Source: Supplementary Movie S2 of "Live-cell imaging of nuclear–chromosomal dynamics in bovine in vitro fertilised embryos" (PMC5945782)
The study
Lipid-rich, dark cytoplasm hides the nuclei of bovine embryos in visible light. The authors inject in vitro fertilised eggs with mRNA for fluorescent markers, film them by confocal microscopy for 8 days, and compare nuclear and chromosomal behaviour with development in culture.

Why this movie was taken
It is an example embryo from the imaged set; no drug treatment is given for it. Top: transmitted-light view. Bottom: fluorescence of the same embryo, with histone H2B-mCherry in red (nuclei/chromosomes) and EGFP-α-tubulin in green (microtubules). Both proteins are made from the injected mRNA. Imaging was three-dimensional, 31 slices over 150 µm, every 10 min; the fluorescence is probably a maximum intensity projection, but this is not stated for the movie. The printed clock runs from 12:00 to 191:20, read as hours:minutes, probably counted from insemination (not stated). The file seems to hold about 360 distinct frames, roughly one per 30 min. No scale bar is visible.

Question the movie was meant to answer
How do the nuclei, chromosomes and microtubules behave in this embryo, and how does it divide and develop over the recording?

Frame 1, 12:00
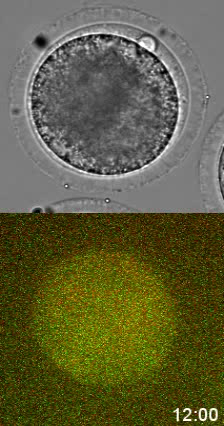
The system is a fertilised bovine egg, a single large cell that should divide without growing, first on maternal stores and then on its own genome, which in cattle takes over mainly around the 8- to 16-cell stage. Normally sperm and egg chromatin form two pronuclei, replicate their DNA, and meet on the first spindle, with the sperm's centrosome helping to organise the microtubules. Errors here can leave daughter cells with extra nuclei or the wrong chromosomes. Because lipid droplets make the cytoplasm opaque, the experiment has the egg translate injected mRNAs, so that H2B-mCherry will mark chromatin and EGFP-α-tubulin the microtubules through cleavage and, if it gets that far, to the blastocyst.

Now the zygote is undivided, filling most of the zona pellucida, with its dark, granular cytoplasm hiding any nucleus. A small clear body in the perivitelline space is probably a polar body, consistent with meiosis but not proof that it is complete. Both channels show only a faint, noisy haze through the cell, so the reporters have probably barely been translated, and autofluorescence may contribute. Pronuclei are likely present or forming if the clock counts from insemination, but H2B does not yet reveal them.

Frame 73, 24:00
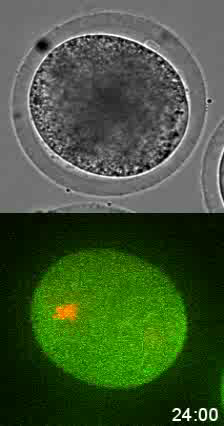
The zygote is still one cell in what looks like its first interphase, and it has now translated enough of both reporters to reveal its chromatin. By 14:00 H2B-mCherry gathers at two well-separated sites, a larger one near the cortex and a smaller one on the far side, probably the two pronuclei, although parental origin cannot be told. The larger patch stays bright and shifts along the periphery. The smaller peaks near 16:00, fades by 20:00, and only a faint, diffuse patch lies in that region at 24:00. Its chromatin may have decondensed, or the pronucleus may have moved deeper into the light-scattering, lipid-rich cytoplasm; loss is not shown.

EGFP-α-tubulin fills the cytoplasm with no visible spindle or clear aster, so mitosis has not evidently begun. For several hours tubulin signal is stronger along the cortex near the smaller patch, where the cytoplasm also looks locally clearer. The cell becomes oval, suggesting cortical or cytoskeletal remodelling, but no furrow forms, and the pronuclei have not visibly met.

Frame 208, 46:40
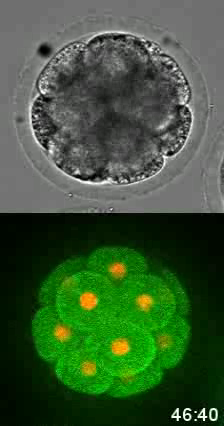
The embryo has switched to rapid cleavage, and its first division makes several cells at once. The two chromatin patches never meet. By 24:40 both are compact and still about 0.6 of a cell diameter apart; between 25:20 and 25:40 they shrink to less than half their area, as expected of condensed, segregating chromosomes. By 26:00 the zygote has gone from one cell to at least three within 20 minutes, with a dim outline suggesting a fourth behind. That is too fast for two successive cleavages and fits the authors' description of direct cleavage to four blastomeres. No spindle is resolved. Bovine zygotes normally build a spindle around each parental genome and then fuse the two; if fusion fails, whole parental genomes can go to different blastomeres, and some cells may lack a nucleus (PMC9528162). The separate masses make that a likely cause here, though a multipolar spindle remains possible and parental origin is unlabelled.

The daughters divide again almost together, between 33:40 and 35:00, then less synchronously, with separating chromatin at 40:40, 41:20 and 42:40. By 46:40 at least ten nuclei are visible, mostly round and one per visible cell. This regularity does not establish correct chromosome content.

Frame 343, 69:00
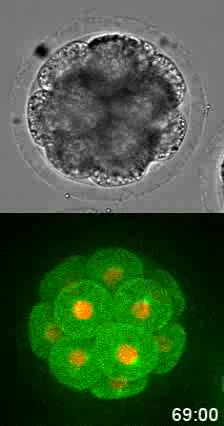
The embryo has stopped cleaving and spent about 22 hours in a long interphase. The same blastomeres keep their places, each visible nucleus staying single and rounded, with no condensed chromosomes, spindle or new furrow, and still about nine or ten nuclei. Several nuclei look slightly larger, consistent with decondensed, growing interphase nuclei.

In cattle, a comparable lag around the 8- to 16-cell stage accompanies the major activation of the embryonic genome, when a lengthened cycle gives time for transcription. That probably explains this pause, but neither reporter measures transcription, and a checkpoint or developmental arrest would look the same until division resumes.

EGFP-α-tubulin becomes concentrated beside at least two nuclei, clearest from 50:20 in one blastomere and later in another, without forming a spindle. It is probably a perinuclear microtubule-organising site, perhaps centrosomal. The blastomeres remain rounded with clear clefts between them, so the embryo has not compacted.

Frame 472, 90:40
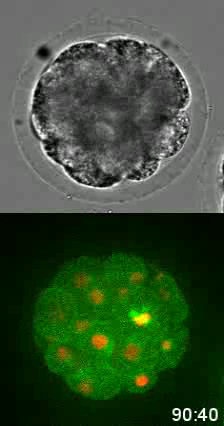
The embryo has left its long interphase and resumed cleavage, which rules out permanent arrest in the cells that divide and fits a temporary lag around genome activation. A peripheral blastomere condenses its chromatin at 80:40 and separates it by 81:20. A central one follows: its large nucleus is round at 81:00, compact and irregular at 81:20, a plate inside a tubulin-rich spindle at 82:00, and two separated masses at 82:20, which then re-form small round nuclei. Mitosis therefore takes about an hour after an interphase of more than a day.

Other blastomeres divide out of step: two near one edge between 85:20 and 86:20, one with an intense spindle at 87:20 that has split by 88:00, and one whose plate at 88:40 has parted by 89:00. At 90:40 the last large nucleus in view, round until 90:20, is condensed H2B overlapped by intense EGFP-α-tubulin. About 14 to 16 chromatin bodies are visible.

Tubulin haze dims at 82:00, 87:20 and 90:40, each time with an intense spindle in view, and recovered within an hour the first two times, so display scaling explains it better than reporter loss. Cell borders blur and some outer clefts become shallower, but the outline is still lobed, so compaction is not shown.

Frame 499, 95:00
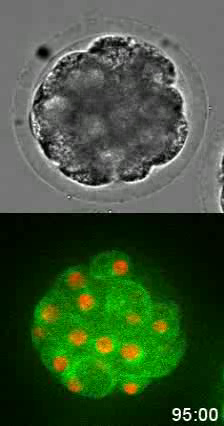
The blastomere that was in mitosis at 90:40 completes chromosome segregation and returns to interphase. By 91:20 its H2B forms two compact masses and the spindle signal has dispersed; by 94:20 the masses are rounder, larger nuclei, so the chromatin is decondensing inside re-formed envelopes. No lagging fragment is visible, though a small error could be missed. About 13 or 14 nuclei are now visible, and tubulin gathers beside several of them, consistent with interphase microtubule organisation.

A peripheral blastomere nearby may be failing. Between 91:20 and 92:40 tubulin patches form there, with a small, intense H2B spot beside its nucleus at 92:00 to 92:20. The nucleus and tubulin persist at 93:20, but by 94:00 that area has lost nearly all of both signals while dark, granular cytoplasm remains in transmitted light. So abrupt a loss of soluble tubulin and chromatin fits membrane rupture with leakage; cell rearrangement is the alternative.

Deeper clefts between the outer cells by the end of the interval show that the embryo has not compacted.

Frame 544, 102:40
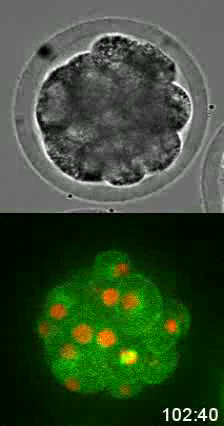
The embryo spends most of this interval in interphase, and then one blastomere enters mitosis. That cell's nucleus, among the largest in view and ringed by tubulin, swells slightly and stays round until 102:20. By 102:40 its H2B has compacted under an intense patch of EGFP-α-tubulin, so the nuclear envelope has presumably broken down and a spindle formed within about 20 minutes. Spindle poles and chromosome alignment are unresolved. The other nuclei remain interphase-like, so cycles are still asynchronous.

About 12 chromatin bodies are visible, with no clear net gain. A nucleus near the embryo's edge fades after 97:20, leaving a small H2B spot at 100:00; it may have moved deeper or fragmented, and cell death is not shown.

The peripheral region I suspected of failing still has granular cytoplasm without either reporter, which favours cell loss or leakage over brief rearrangement. Neighbouring cells keep most of their tubulin signal, and deep clefts show that the embryo has not compacted.

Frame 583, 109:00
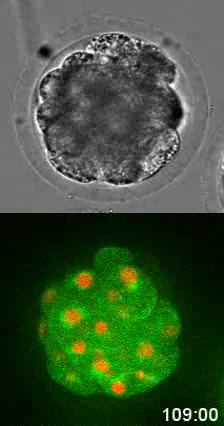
Cleavage speeds up as several blastomeres divide in turn, with mitosis itself brief compared with the interphases between. The cell in mitosis at 102:40 has lost its spindle by 103:00, leaving one small, bright chromatin mass and a dim one beside it that probably lies deeper; the first then enlarges as a daughter nucleus.

A neighbouring large nucleus, round at 102:40, is an H2B plate with tubulin on both sides at 103:00, a bipolar spindle, and two separated masses at 103:20. A third small body lies near them at 103:40 but is not distinct by 104:00, so missegregation is possible and an overlapping cell equally so. Another cell condenses at 104:40 and splits by 105:20.

The central blastomere divides next. Its large nucleus stays round until 106:00, then is compact chromatin inside an intense spindle from 106:20 to 107:20, and separates by 107:40. At 108:00 two small nuclei are joined by a tubulin-rich bridge, probably central-spindle microtubules narrowing into a midbody as the cell finishes cytokinesis. By 109:00 the bridge has gone and the nuclei are rounding. About 15 chromatin bodies are now visible, and peripheral clefts still argue against compaction.

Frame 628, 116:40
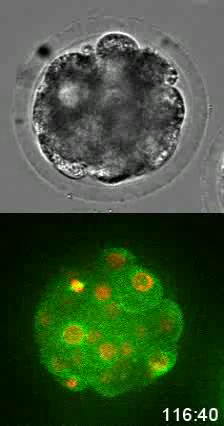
The embryo keeps cleaving out of step, and some outer cells look abnormal. From 110:40 to 111:40 a narrow edge cell holds two touching, compact H2B bodies. Tubulin fills this whole cell rather than forming a spindle, and the bodies become two or three small, round ones by 112:40 and fragments by 113:40; from 114:20 only a faint, diffuse nucleus is seen there. Micronuclei after missegregation or apoptotic fragmentation would both look like this. A separate intense H2B spot travels along the rim between 110:20 and 114:00 with no tubulin of its own, which favours a dead-cell fragment.

A smooth, round, tubulin-rich body without clear H2B is present from about 113:20 to 115:40 and gone by 116:00. It is too uniform and long-lasting for the spindles seen here, so it is perhaps a small anucleate cell, or one whose nucleus is hidden. From 116:00 another blastomere has condensed H2B overlapped by tubulin, so it is in mitosis.

From 114:20 one large nucleus has a ring of H2B around a weak centre, possibly a large nucleolus excluding chromatin or early condensation. About 17 chromatin bodies are visible, a modest gain. Clefts have smoothed along one side, perhaps early adhesion, but outer lobes remain, so compaction is incomplete at most.

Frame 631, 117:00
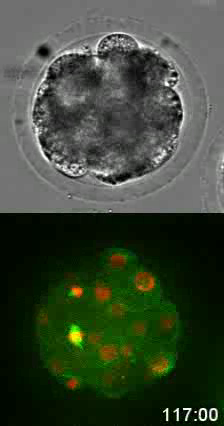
A large blastomere enters mitosis within this 20-minute step. At 116:40 its nucleus was still round, with EGFP-α-tubulin ringing it, as expected when microtubules gather around the envelope before division. By 117:00 H2B is one compact mass inside an intense, elongated spindle, so the envelope has presumably broken down, giving microtubules access to the condensed chromosomes. Tubulin tapers away on both sides of the chromatin, clear evidence of a bipolar spindle. The central chromatin fits prometaphase or metaphase, but a small extra pole or stray chromosome could be missed.

The blastomere already in mitosis keeps compact H2B, while its tubulin shrinks to a small patch at one side. Its spindle may be disassembling or have turned; separated daughter chromatin is not evident.

The nucleus with the H2B ring has not condensed further. Tubulin haze falls by about two-fifths across interphase cells as well, while their H2B stays bright; the same dimming came with earlier intense spindles, so the display is probably scaled to the spindle and cytoplasmic tubulin has not been used up.

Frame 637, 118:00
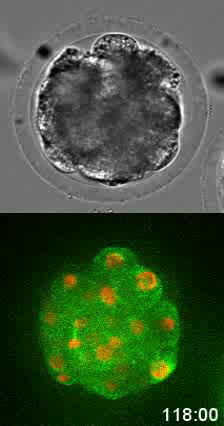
The blastomere with the bipolar spindle goes from metaphase to telophase in under an hour. By 117:20 its H2B lies as a band across the spindle, with tubulin on both sides, as expected of chromosomes aligned at metaphase. By 117:40 two compact masses have separated, so the sister chromatids have been pulled apart. At 118:00 a tubulin-rich strand joins them, probably central-spindle microtubules narrowing toward a midbody during cytokinesis. No lagging chromatin is visible, though a small fragment could be missed.

The other mitotic blastomere has lost its compact chromatin by 117:20; two dim bodies there are probably its daughters, and one is a brighter, round nucleus by 118:00. Deeper in the embryo, tubulin briefly covers a dim chromatin body, possibly another, poorly resolved spindle. The ring-shaped nucleus still has not condensed.

Cytoplasmic tubulin returns everywhere to its earlier brightness as soon as the intense spindle disappears, as expected of display scaling to the brightest structure.

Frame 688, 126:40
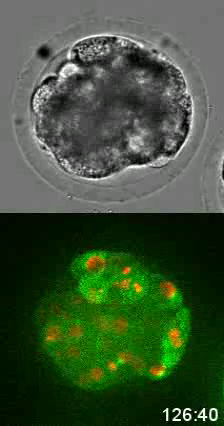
The embryo keeps cleaving, but one outer blastomere appears to fail at mitosis or begin dying. Its ring-shaped nucleus persists to 120:40, too long for simple early condensation, so a nucleolus excluding chromatin now seems likelier. At 121:00 the ring becomes clumpy, and by 121:20 it has broken into separate H2B bodies with small tubulin patches among them. The nuclear envelope has therefore probably broken down, but the chromosomes do not line up. Several small, bright bodies remain at 126:40, spread through a cell that keeps its tubulin. Retained cytoplasm and over five hours of persistence favour micronuclei after scattered segregation, perhaps from a multipolar spindle; apoptotic fragmentation remains possible, and no abnormal spindle was caught.

Another large outer blastomere fares better: its nucleus is round at 123:20, compact under intense tubulin at 123:40, and replaced by two separated chromatin masses at 125:00. By 126:40 one probable daughter nucleus looks bilobed, so its segregation may be imperfect.

Deeper, smaller cells also divide, with paired compact H2B at 124:40 and a tubulin strand beside small nuclei by 126:40, probably a midbody. Outer cells still bulge and shift, so compaction remains incomplete.

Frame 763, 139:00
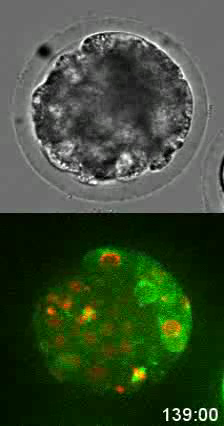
Most of the embryo is now cycling as small cells, while a few large outer blastomeres lag. On the small-cell side, compact H2B under concentrated tubulin appears at 131:00, 132:20 and 134:20, each dividing within about an hour, and two more small spindles are present at 139:00, so divisions remain asynchronous. About 20 chromatin bodies are visible. Splitting the H2B pool among daughters may dim each nucleus, though depth contributes.

The lagging cells keep stronger tubulin and large H2B-ringed nuclei, consistent with slower cycles, perhaps after chromosome errors. The bilobed nucleus is two separate bodies by 127:00, so that cell may be binucleate or overlap a neighbour. The scattered H2B bodies persist to about 129:40, beside a ringed nucleus that therefore belongs to another cell, so they have not simply fused into it. That ringed nucleus condenses at 135:40, becomes an irregular mass with stray bits at 136:00 to 136:40, never forms two clean daughters, and leaves only small spots by 139:00: probably another failed mitosis. The rounded tubulin-rich region beside it is probably this cell's own cytoplasm, since the nucleus sat at its edge.

Outer lobes bulge until 134:40, then largely flatten, suggesting compaction is under way.

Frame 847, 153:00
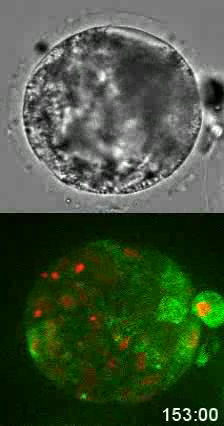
The embryo compacts and becomes an expanding blastocyst. Outer cells flatten by 146:00, when a clear, curved-edged space appears, probably early blastocoel. In mammalian blastocysts, ion transport by sealed trophectoderm draws water inward; here the embryo widens by roughly a tenth by 153:00 and closes the perivitelline gap. Flattened nuclei at the edge fit an outer epithelium under stretch. Small cells still divide: chromatin pairs separate near 147:00, and a compact plate with concentrated tubulin at 152:00 has split by 152:20.

The tubulin-rich region that followed the failed mitosis is not empty: from 139:40 to about 145:00 it holds several small H2B bodies, as expected of micronuclei or fragmented chromatin, which are no longer distinct within it by 146:00.

A lagging, tubulin-rich cell is pushed out in under an hour. Its nucleus is round at 150:20, drawn into a dumbbell at the zona at 150:40, and outside in a rounded cell at 151:00. With no spindle visible, squeezing through a narrow opening, perhaps the injection hole, fits better than anaphase. The tubulin-rich region left inside now lacks visible H2B; it may be cytoplasm left behind or a neighbour.

Other compact, bright H2B spots persist for hours without spindles, suggesting pyknotic nuclei, though dying cells are not proven.

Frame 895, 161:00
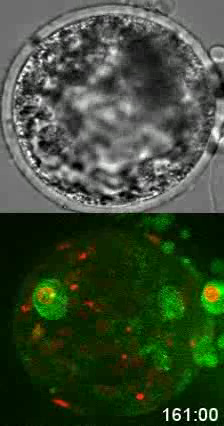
The blastocyst keeps expanding, presumably because its trophectoderm pumps ions and draws water into the cavity. After a slight shrinkage around 156:00, perhaps a brief leak or contraction, it widens steadily and is about an eighth wider by 161:00, with the zona still a distinct, tight-fitting layer around it.

Lagging cells do not join this epithelium. One, pressed against the wall at 153:00, rounds up by 157:00 and is a smooth sphere with an H2B-ringed interphase nucleus at 161:00. Its strong tubulin fits few divisions diluting the injected reporter; rounding suggests weak adhesion. Opposite it, the tubulin-rich body left after the extrusion still shows no nuclear H2B, so it is probably an anucleate fragment or a cell that has lost its chromatin. The extruded cell keeps its nucleus, while tubulin-containing vesicles without clear H2B appear outside the zona by about 154:20, probably shed cytoplasm or blebs.

Compact H2B spots persist; some at the rim are elongated, fitting flattened trophectoderm nuclei seen edge-on, so not all need be pyknotic. Division has probably not stopped: at 157:20 compact H2B coincides for about 40 minutes with concentrated tubulin, probably a small spindle, and diluted tubulin could hide others.

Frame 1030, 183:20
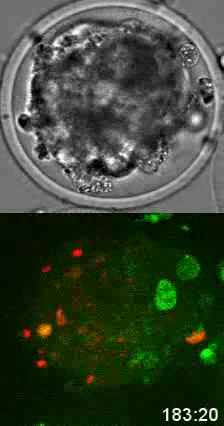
The blastocyst finishes expanding and then collapses, presumably because its epithelium springs a leak and loses cavity fluid faster than ion pumping can replace it. The embryo widens, its cavity clears and the zona thins around it, and it still fills the zona at 177:20. By 178:00 it has pulled away from the zona, so the collapse begins within about 40 minutes; the cavity continues to shrink to about 180:00, and the zona, relieved of pressure, recoils and thickens. Bovine blastocysts can collapse and re-expand, but this one is still shrunken at 183:20.

It also sheds cells. Several dark bodies in the reopened perivitelline space coincide with small, bright H2B spots, consistent with pyknotic, dying cells; a granular sphere there contains tubulin but no visible H2B.

The lagging cell keeps its ringed nucleus to 174:00, is stretched with displaced H2B at 175:20, and by 176:00 has compact H2B bodies scattered across its site and dimmer tubulin, favouring apoptotic fragmentation over another failed mitosis. What remains is a round body with diffuse H2B and little tubulin, as expected of a dying cell. The tubulin-rich body without H2B persists and rounds into a smooth sphere as the wall around it slackens.

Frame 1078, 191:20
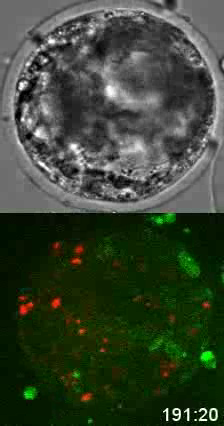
The blastocyst re-expands, so its collapse was reversible: the trophectoderm presumably resealed and resumed ion-driven fluid pumping. It is still shrunken at 185:20, fills much of the zona by 186:20 and presses against it by 187:20, with clearer cavity regions and a thinner zona at 188:40. By 190:20 it has partly collapsed again, opening a gap along one side while the zona thickens; the gap has mostly closed by 191:20. Such pulsing fits repeated leaks and resealing, with contraction perhaps helping to expel fluid. It has not hatched by the end.

Excluded cells keep breaking down. One shed body loses its tubulin by 186:00 but keeps H2B, as expected if a dead cell's membrane leaks soluble protein while chromatin stays. The tubulin-rich body without H2B is elongated at 186:40, still present at 187:00 and gone by 187:20, probably by rupture as the cavity refills; the granular sphere is flattened against the zona. Compact H2B spots remain, but no spindle is visible, and diluted reporters leave the viable cell number and chromosome content unknown.

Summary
A bovine embryo cleaves without growing, first on maternal stores and later on its own genome, then seals an outer epithelium that pumps a cavity. This zygote translated both reporters by 14:00, when H2B marked two probable pronuclei, which stayed far apart. It was one cell at 25:40 and at least three at 26:00; the authors describe direct cleavage to four. A nearly synchronous second round (33:40 to 35:00) and a looser third (40:00 to 43:00) gave at least ten nuclei by 46:40. The blastomeres then stayed in interphase until 80:40, consistent with the lag around genome activation, although transcription was not measured. Cleavage resumed out of step, with mitoses of roughly an hour. By 139:00 small cells had kept dividing while a few large, tubulin-rich cells lagged, some probably after faulty mitoses. Outer cells flattened and a cavity appeared around 146:00. The blastocyst expanded until about 177:00, collapsed by 178:00, and re-expanded by 187:20, still inside its zona at 191:20. Several lagging cells were extruded, rounded up or broke down.

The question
The movie answers this partly. It clearly shows direct cleavage to three or more cells within 20 minutes, later asynchronous division, a long pause (46:40 to 80:40) and development to a blastocyst. Nuclear and microtubule behaviour is clearest in single divisions: the plate in its spindle at 82:00 and segregation at 82:20, the midbody-like bridge at 108:00, and metaphase to telophase from 117:00 to 118:00. Between divisions, tubulin gathers beside or around several nuclei. The two chromatin masses were never seen to meet, and no first spindle was resolved, so the mechanism of direct cleavage is inferred. Scattered H2B from 121:20 and again from 136:00 suggests failed segregation but does not prove it. After about 140:00, diluted reporters and overlapping cells prevent reliable counts of cells, spindles or chromosomes.

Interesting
First, the first division may have split the parental genomes. In other bovine zygotes, parental spindles that do not fuse can send whole genomes to different blastomeres (PMC9528162), and here two separate masses condensed before direct cleavage. Multipolar division on one spindle is the alternative. Parent-specific DNA markers or haplotyping of single cells would decide.

Second, the blastocyst may discard defective cells. Exclusion of lagging cells is well supported; a chromosomal cause is a guess. A tubulin-rich region held scattered H2B bodies from 139:40 to 145:00, and after a nucleus was squeezed out through the zona at 150:40, a tubulin-rich body without visible H2B remained until 187:00. It could be cytoplasm left behind, surviving a day and a half without a nucleus, or a cell whose chromatin was lost. Lineage tracing, a membrane marker and sequencing of excluded and retained cells would test this.

Third, the cavity collapses within about 40 minutes and refills over hours, while the zona thickens and thins in step. This fits junction leaks followed by resealing, perhaps with contraction. The volume cycle is clear, its cause is not. Fluorescent dextran could report leaks, and inhibiting myosin or the sodium pump would separate contraction from refilling; imaging damage needs unilluminated controls.

